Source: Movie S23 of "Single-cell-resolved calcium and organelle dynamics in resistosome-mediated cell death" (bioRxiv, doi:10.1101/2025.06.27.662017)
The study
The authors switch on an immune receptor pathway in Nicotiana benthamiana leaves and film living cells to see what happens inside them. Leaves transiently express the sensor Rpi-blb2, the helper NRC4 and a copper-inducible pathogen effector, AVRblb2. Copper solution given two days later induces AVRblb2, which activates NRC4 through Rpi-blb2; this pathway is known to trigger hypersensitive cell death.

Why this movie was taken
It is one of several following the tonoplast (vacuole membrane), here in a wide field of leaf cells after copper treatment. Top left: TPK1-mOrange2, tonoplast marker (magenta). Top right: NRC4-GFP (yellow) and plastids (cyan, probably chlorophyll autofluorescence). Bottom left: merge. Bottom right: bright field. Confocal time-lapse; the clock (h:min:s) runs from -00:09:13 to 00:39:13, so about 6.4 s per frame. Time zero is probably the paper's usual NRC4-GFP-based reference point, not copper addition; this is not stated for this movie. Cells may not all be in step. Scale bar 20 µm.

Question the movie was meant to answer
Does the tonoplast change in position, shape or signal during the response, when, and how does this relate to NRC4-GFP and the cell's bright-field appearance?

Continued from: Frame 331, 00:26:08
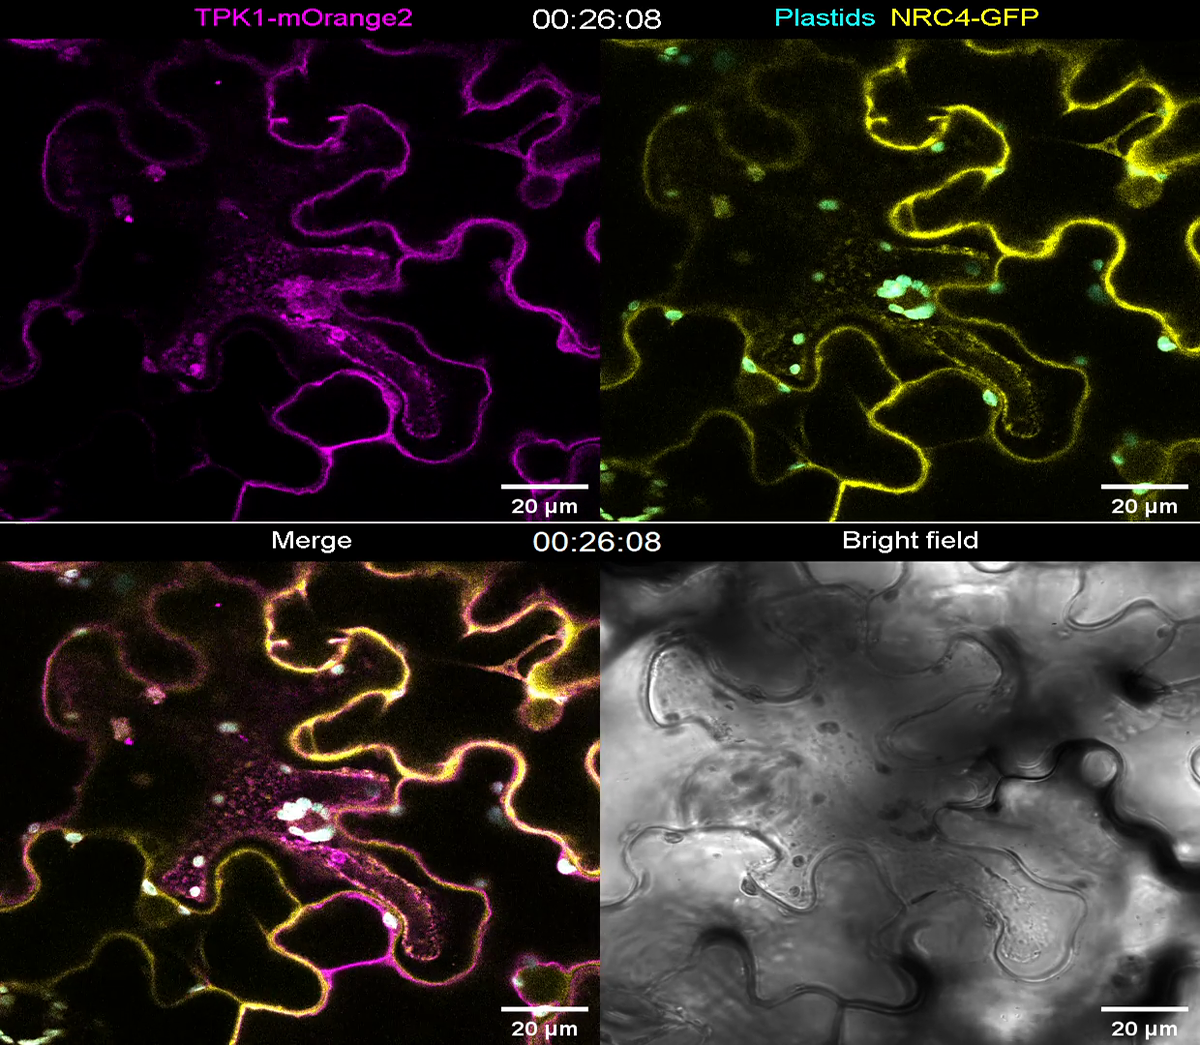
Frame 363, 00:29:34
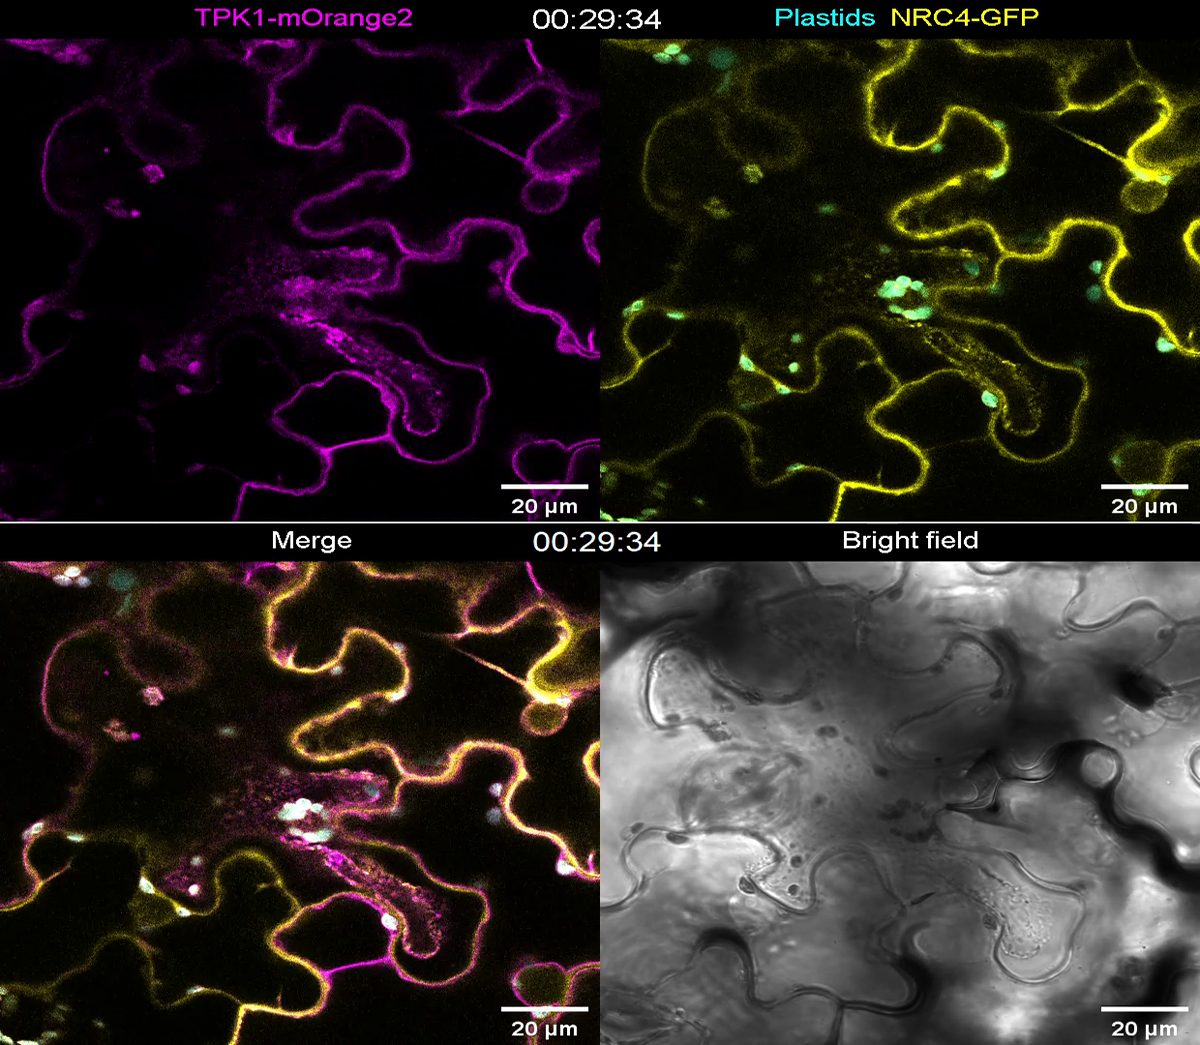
The large left-hand cell is shrunken and otherwise nearly still, but its tip keeps creeping inward while its surface signal fades slowly. The retracted tip in its lower-right lobe moves just under 1 µm farther from the wall in three and a half minutes and the gap stays dark, so slow water loss probably continues. TPK1 and NRC4-GFP speckles dim further through the middle and lower-left lobe, while the retracted lobes stay bright. Because the fading is regional and neighbours keep their signal, general bleaching is unlikely; sinking of the surface layer or local membrane breakdown remains possible. TPK1 fills the lower-right lobe as patches without a clean vacuole outline, which suggests a crumpled or fragmented tonoplast but does not prove rupture.

The upper right-hand neighbour remains fully motile. Its two spurs join into a bridge by about 27:50, which branches and then folds back into the wall layer within two minutes. The branched stub beside its nucleus becomes a long, straight strand. The poorly TPK1-expressing cell also remakes strands, and both vacuoles stay dark.

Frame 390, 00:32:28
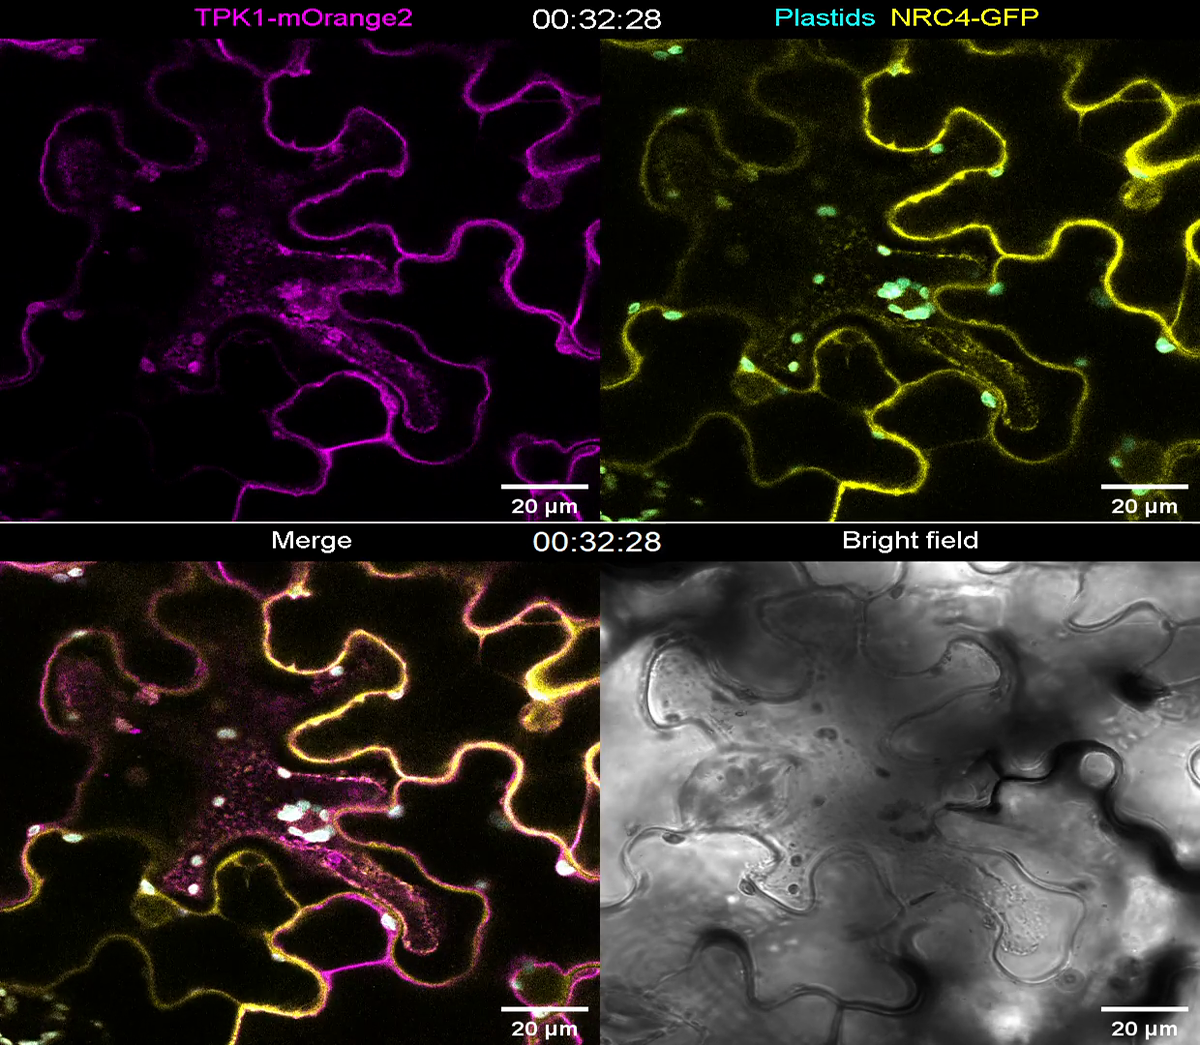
The large left-hand cell still has its surface membranes, so their earlier fading probably did not mean tonoplast breakdown. Until about 31:56 it changes little; by 32:28, TPK1 speckles with fainter NRC4-GFP reappear through its middle, and a face-on TPK1 patch appears in its upper-left lobe. Plastids sharpen or vanish across the field and the right-hand nucleus looks smaller, so this jump is mostly a focus shift. It is unlike the change at 16:30, which built up over about two minutes in this cell alone while the rest of the field kept its focus.

The retraction does not depend on that jump. The tip of the lower-right lobe still creeps inward at about 0.2 µm per minute, the gap stays dark and the bright-field wall holds, so shrinkage is slow but not over. TPK1 patchiness still leaves rupture unresolved.

The upper right-hand neighbour remains motile: before the shift, its long strand by the nucleus retracts, while a spur from its lower-lobe wall lengthens. The poorly TPK1-expressing cell builds an arched, branched strand, and both vacuoles stay dark.

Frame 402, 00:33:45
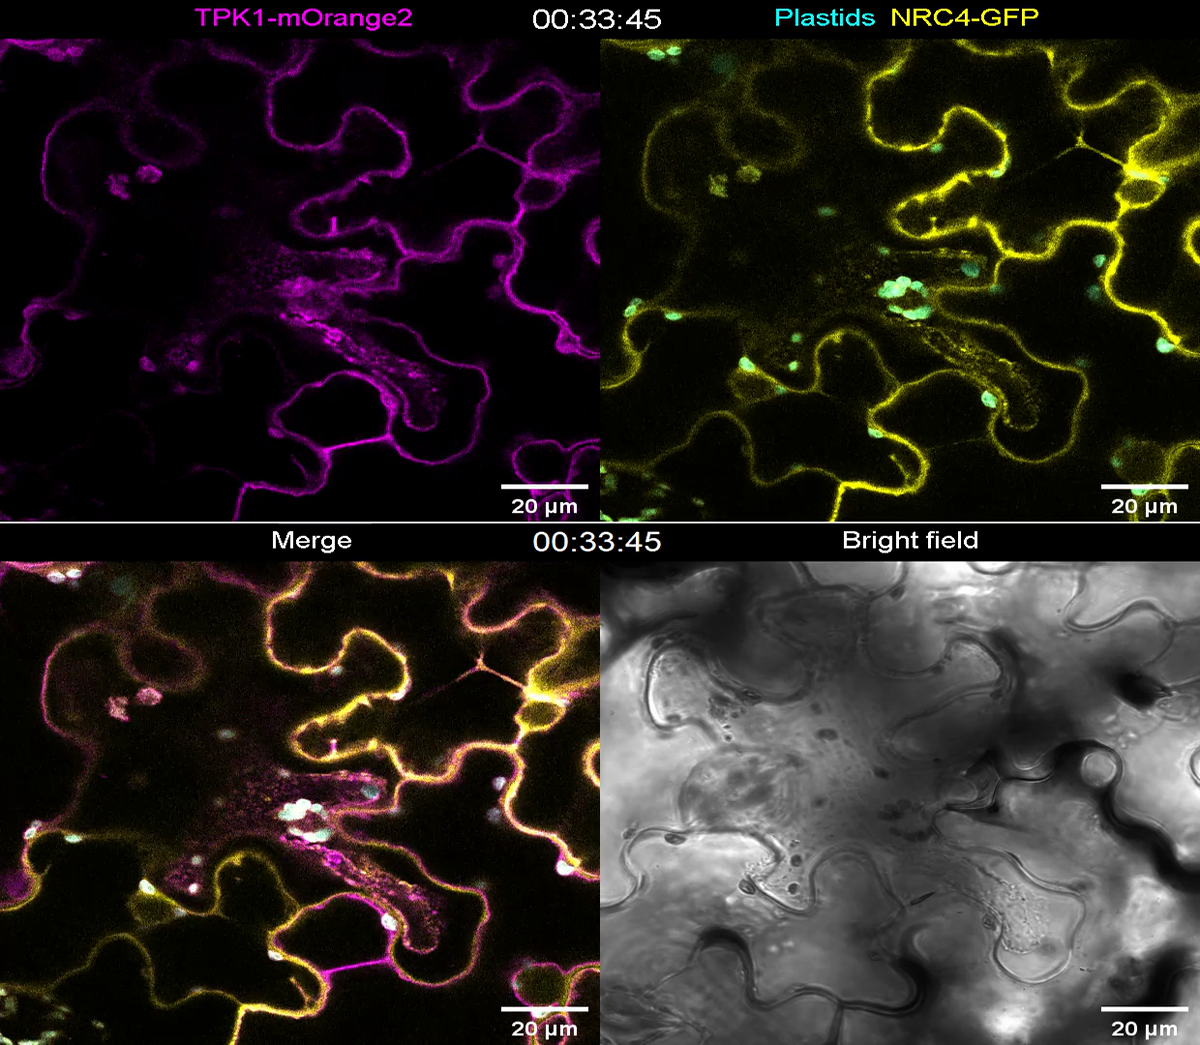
The large left-hand cell stays shrunken: any further retraction of its lower-right tip is too slow to see over a minute, the gap stays dark and the bright-field walls hold. Its TPK1 and NRC4-GFP speckles fade again through the middle and upper parts over about a minute, while the retracted lobes stay bright. Since speckles that faded before came back, this is more likely the surface layer moving out of focus again than membrane loss. As the face-on TPK1 patch in its upper-left lobe disappears, two granular bodies about 4–5 µm wide, carrying both TPK1 and NRC4-GFP, stand out. They are probably clumped cytoplasm with folded or vesiculated tonoplast, and both have been visible for minutes. The one beside the neighbour's lobe stays fixed, whereas the other drifts about 3 µm, slowly and without the directed runs of streaming, so it may hang loose in the cell's interior or lie at another depth.

The upper right-hand neighbour remains motile. A three-way strand junction forms within about 15 seconds and persists while its arms shift, and spurs, one TPK1-rich, project into its lower lobe. The poorly TPK1-expressing cell dismantles its arch to a remnant. Both vacuoles stay dark, without visible rupture.

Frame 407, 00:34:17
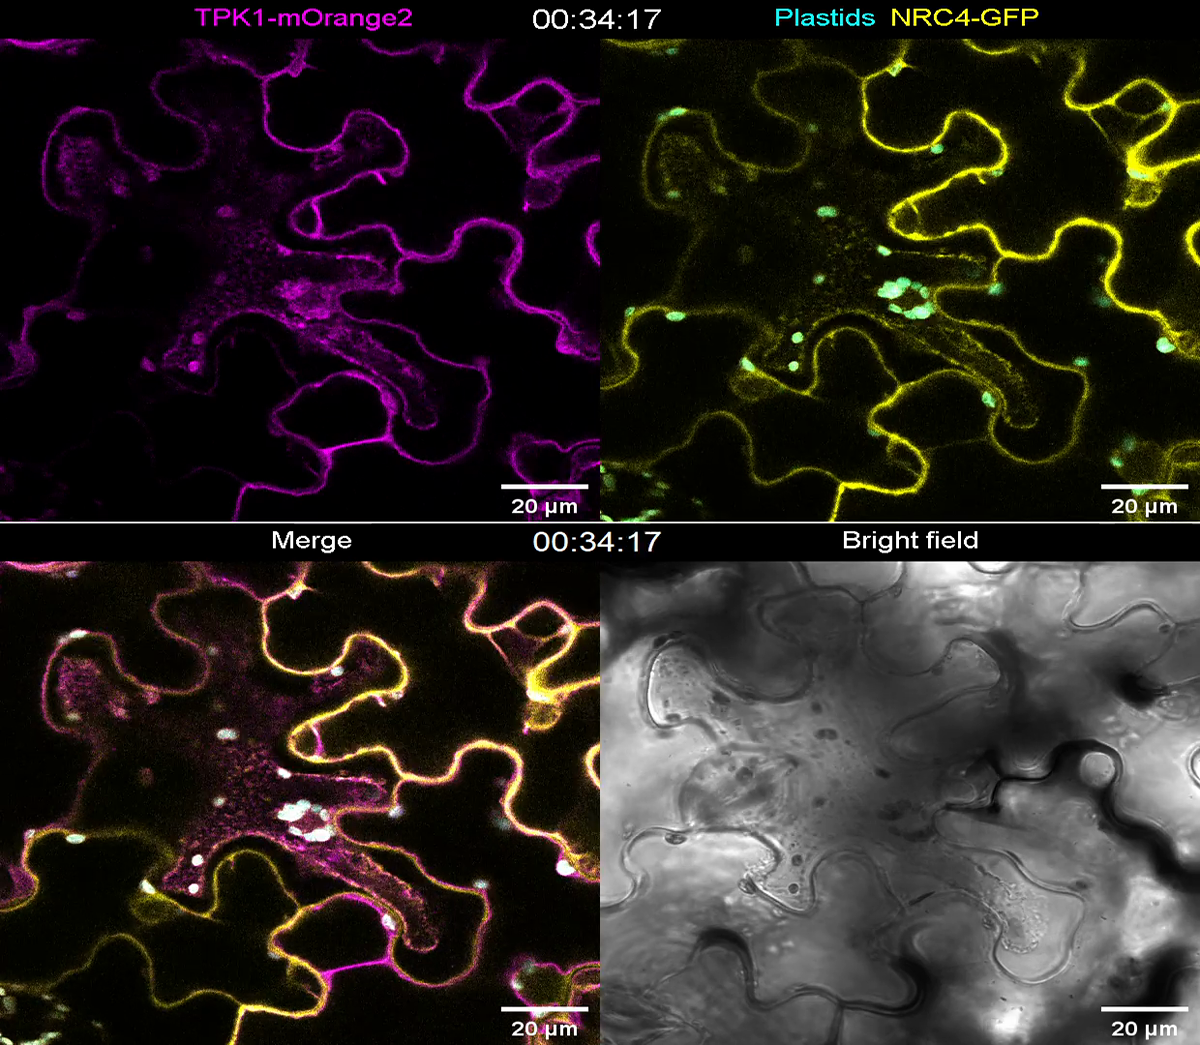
The large left-hand cell keeps its shrunken protoplast and surface membranes, with no visible new step toward rupture. TPK1 speckles and dim NRC4-GFP return through its middle, gradually at first and then abruptly by 34:17. The face-on TPK1 patch also reappears in its upper-left lobe as the two granular bodies fade. Plastids and the right-hand nucleus change together, so the jump is mostly refocusing. This second recovery strengthens the case that the speckles were not lost, and suggests that the bodies lie at another depth. The gap stays dark, and half a minute is too short to show the tip's slow retreat.

The upper right-hand neighbour is still motile: before the focus jump, its three-way junction slides toward the nucleus and disappears, while the TPK1-rich spur in its lower lobe extends into a bridge within about 15 seconds. The bridge carries little NRC4-GFP, so it is probably mostly tonoplast with little cytoplasm. The vacuole on either side stays dark.

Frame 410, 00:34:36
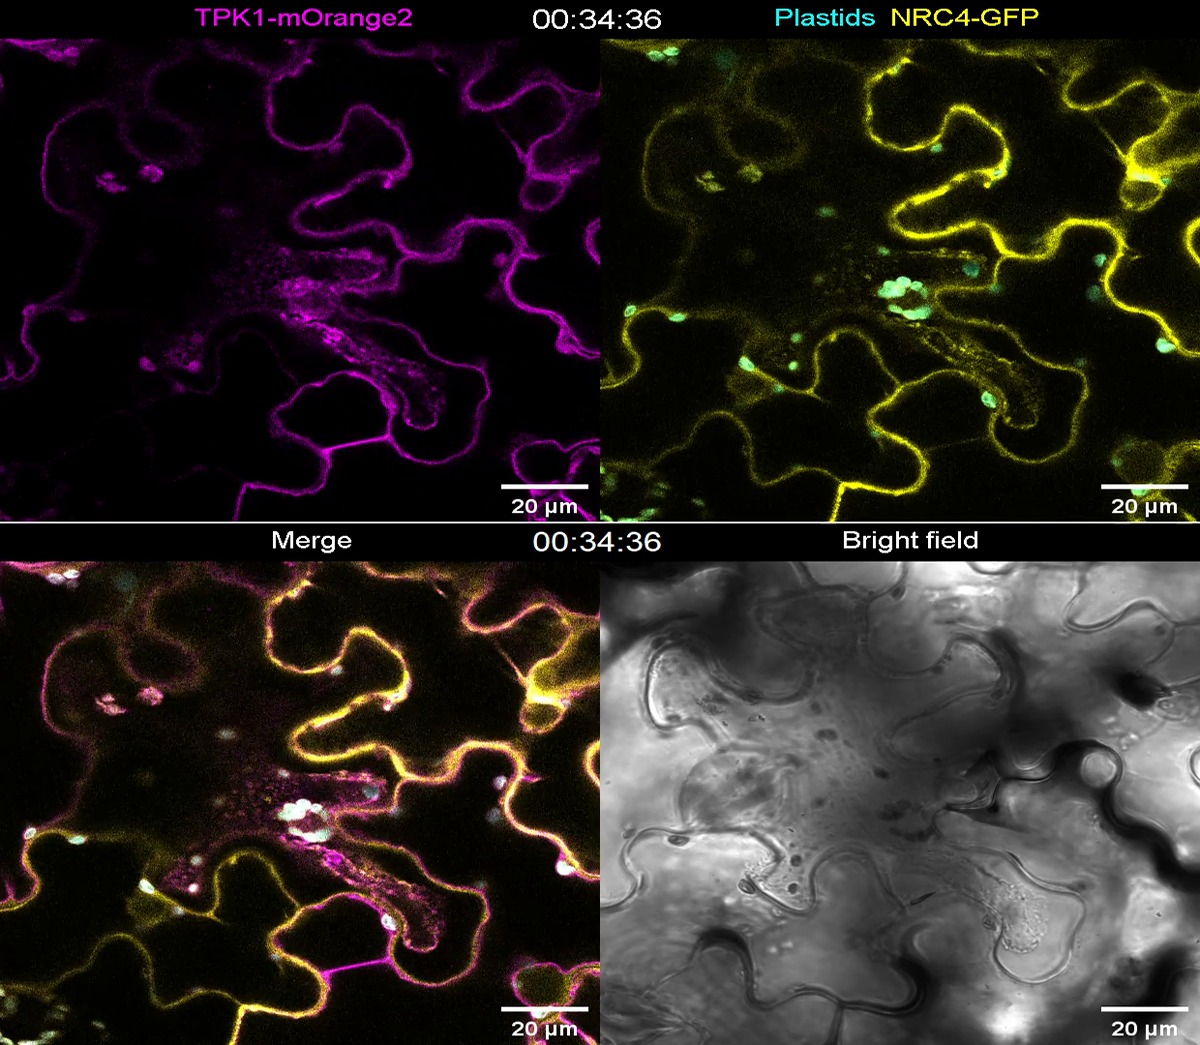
The large left-hand cell remains shrunken, and nothing here shows it moving closer to tonoplast rupture. Its main change is one abrupt step by 34:24, after which it barely changes: the TPK1 patch in its upper-left lobe gives way to the two granular bodies, and speckles dim through the cell's middle. Plastids and outlines across the field switch with it, so this is refocusing back to the earlier depth. Both bodies return close to where they were, one having drifted by about a micrometre, which supports their being persistent clumps of cytoplasm and membrane. At this depth, TPK1 is coarser and clumped along the lower-right lobe, consistent with a crumpled or fragmented tonoplast. The gap beside the retracted tip stays dark.

The upper right-hand neighbour is still motile. Its TPK1-rich bridge survives the focus step, shrinks to a remnant by 34:30 and is gone by 34:36, so this loss is probably real strand turnover. Its vacuole stays dark.

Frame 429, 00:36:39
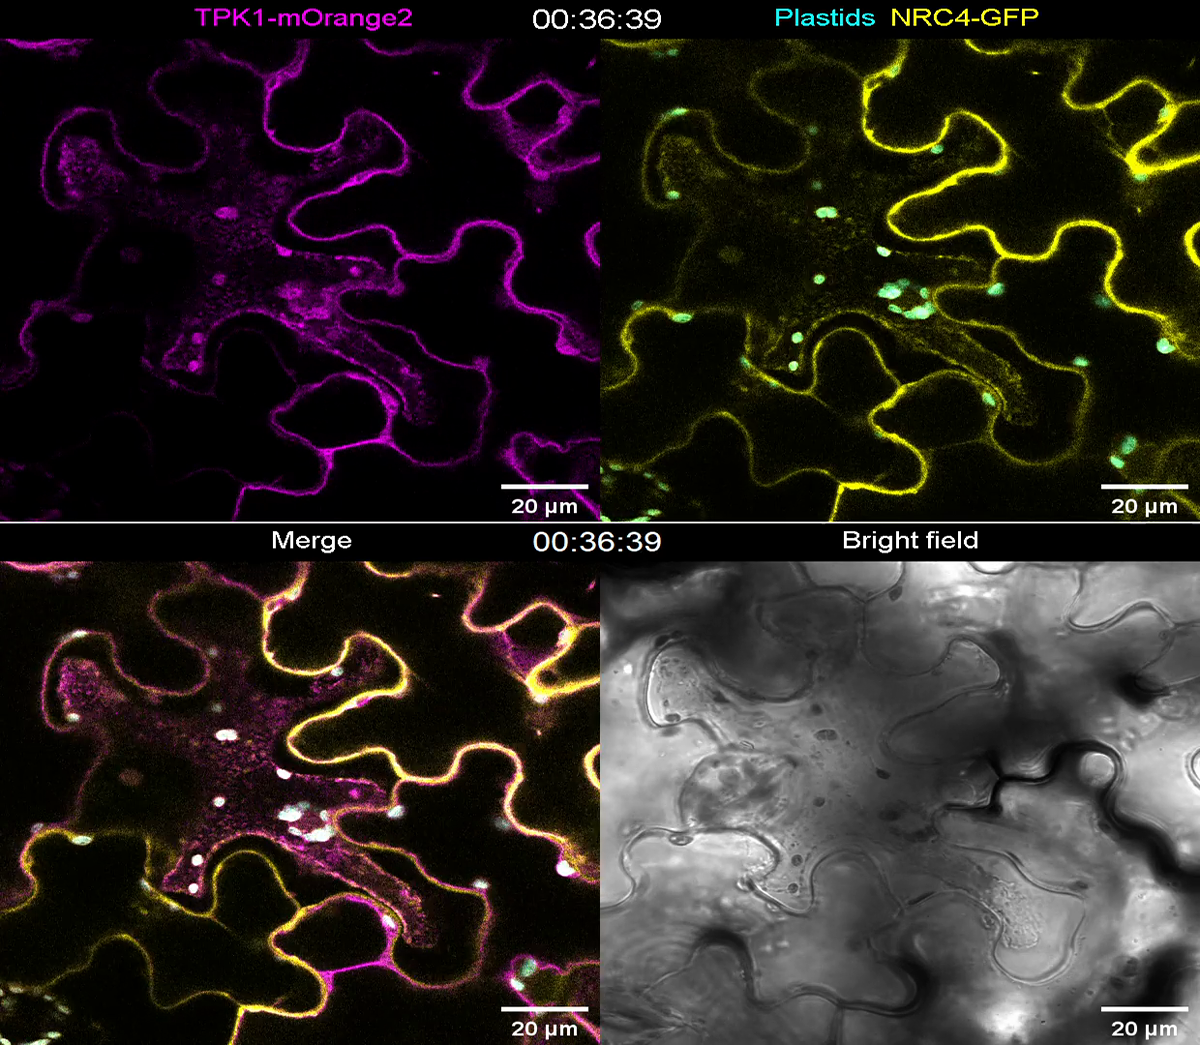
The large left-hand cell stays shrunken with its membranes still present, and no step toward tonoplast rupture is visible. It changes little until about 36:19, apart from the slow retreat of its lower-right tip and the drift of one granular body. By 36:39, TPK1 speckles with dim NRC4-GFP return through its middle and the two bodies vanish, while plastids switch across the field, so this is another refocus. The view is informative, though: the speckled layer now runs continuously from the lower lobes into the upper-left lobe, passing around the neighbour's smooth-edged lobe that held the reversible TPK1 folds. In the upper-left lobe the speckled patch sits inside the outer edge across a dark gap, so the protoplast has withdrawn there too, and shrinkage involves the whole cell and not just its lower-right lobe.

The upper right-hand neighbour remains motile. A strand spans its vacuole by 34:56, detaches from the lower wall by 35:34 and shortens to a stub before the refocus. In a lobe beside its nucleus, a TPK1-lined pocket swells and stays open. Its vacuole stays dark, so it still looks alive beside a shrunken neighbour.

